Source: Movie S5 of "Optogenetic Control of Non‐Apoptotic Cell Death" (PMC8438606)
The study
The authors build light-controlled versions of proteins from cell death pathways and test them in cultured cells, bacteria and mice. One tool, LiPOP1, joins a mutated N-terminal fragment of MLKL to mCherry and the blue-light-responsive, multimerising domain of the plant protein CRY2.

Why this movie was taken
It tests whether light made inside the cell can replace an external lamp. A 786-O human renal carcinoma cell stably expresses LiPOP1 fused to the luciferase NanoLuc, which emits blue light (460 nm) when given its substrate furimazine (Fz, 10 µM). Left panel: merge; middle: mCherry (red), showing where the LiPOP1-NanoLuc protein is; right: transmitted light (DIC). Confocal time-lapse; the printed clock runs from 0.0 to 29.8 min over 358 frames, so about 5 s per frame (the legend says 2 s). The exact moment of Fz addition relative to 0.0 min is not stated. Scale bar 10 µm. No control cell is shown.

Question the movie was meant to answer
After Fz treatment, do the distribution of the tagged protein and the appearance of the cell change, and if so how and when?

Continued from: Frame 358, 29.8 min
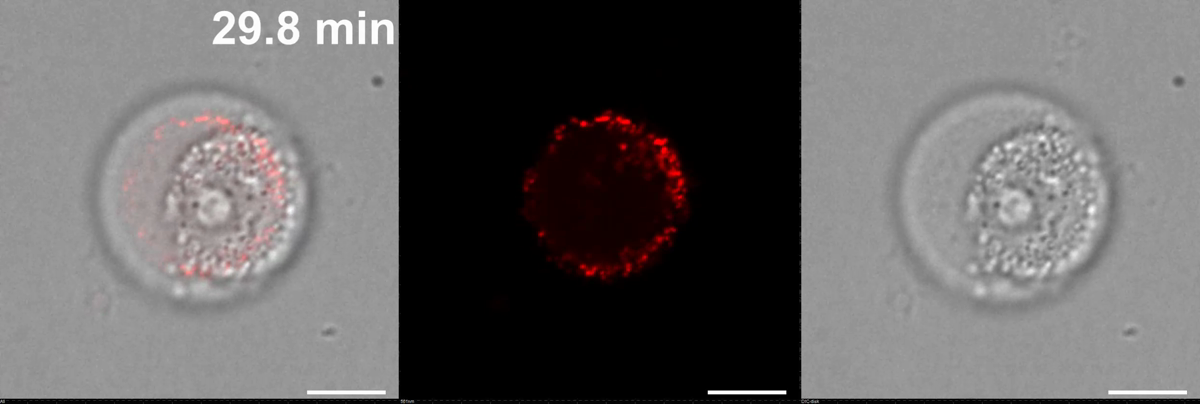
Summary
LiPOP1-NanoLuc couples light made inside the cell to a membrane-damaging protein: furimazine oxidation should activate CRY2, which clusters MLKL fragments so that they bind acidic plasma-membrane lipids. At 0.0 min the fusion protein is mostly cytosolic in a spread cell. It reaches the plasma membrane with a half-time near 10 s, lines it by 0.7 min, and the cytosol dims further until about 4 min. The cell keeps its general form at first, then withdraws its processes from about 5 min and rounds up by 12 min. A large bleb emerges at 12.1 min and two more by 14.1 min, while the labelled rim breaks into beads. The blebs broaden and fuse with the cell from about 15.5 min, the largest merges at 17.7-18.4 min, and a sphere about 25 µm across forms by 20.3 min. It swells slowly to nearly 26 µm and levels off at about 27.5 min. Ion entry followed by water probably drives the swelling, and the plateau suggests exhausted gradients. Interior mCherry falls gradually, without evident gross rupture; leakage and viability were not measured.

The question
Yes, both change, in a clear order. The protein moves from cytosol to plasma membrane within 40 s (0.0 versus 0.7 min; still at the edge at 8.2 min), then becomes beaded (14.1 min). The cell retracts, blebs from 12.1 min and balloons by 20.3 min, with only slow further swelling by 29.8 min. The movie answers what happens and when clearly for this one cell, but only partly whether furimazine causes it. The addition time is unknown, the move starts together with the imaging, and without a control cell, light used for imaging could have activated CRY2. In the study's lamp-driven HeLa cell, a few seconds of mCherry imaging alone moved nothing, a brief argument against the mCherry laser. The mechanism of swelling and the moment of death are also not shown.

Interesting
Membrane loading precedes blebbing by more than 11 min, and beading accompanies blebbing. The study's lamp-driven HeLa cells show a similar lag: annexin V staining at about 10.6 min, a bleb at 11.6 min and, in another cell, a calcium signal rising at about 9-12 min. Repair and ion pumps may delay failure, or larger assemblies may be needed. Imaging calcium, a leakage dye and ESCRT-III recruitment, with repair blocked, would test this.

The flank bleb here shows diffuse label without a LiPOP1 rim, as does an in-focus HeLa bleb with an annexin V edge, and later beads drift on the bulge but stay put beside the organelles. Cortex may hold clusters while lipid flows into blebs. The other two blebs here probably lay outside the confocal plane, so I am moderately confident of the difference, less of the cause. Three-dimensional imaging with membrane and actin markers, plus FRAP, would test it.

A nuclear pool appears in probable nucleoli by 0.7 min and fades by about 8 min. Clustered basic MLKL surfaces might bind RNA, drawing on protein already in the nucleus; MLKL is thought to carry a nuclear localisation site in the same N-terminal domain (PMC10298923), so import could contribute. I am fairly sure of the signal, not its identity. A nucleolar marker, RNA-binding mutants and a CRY2-mCherry control would test this.

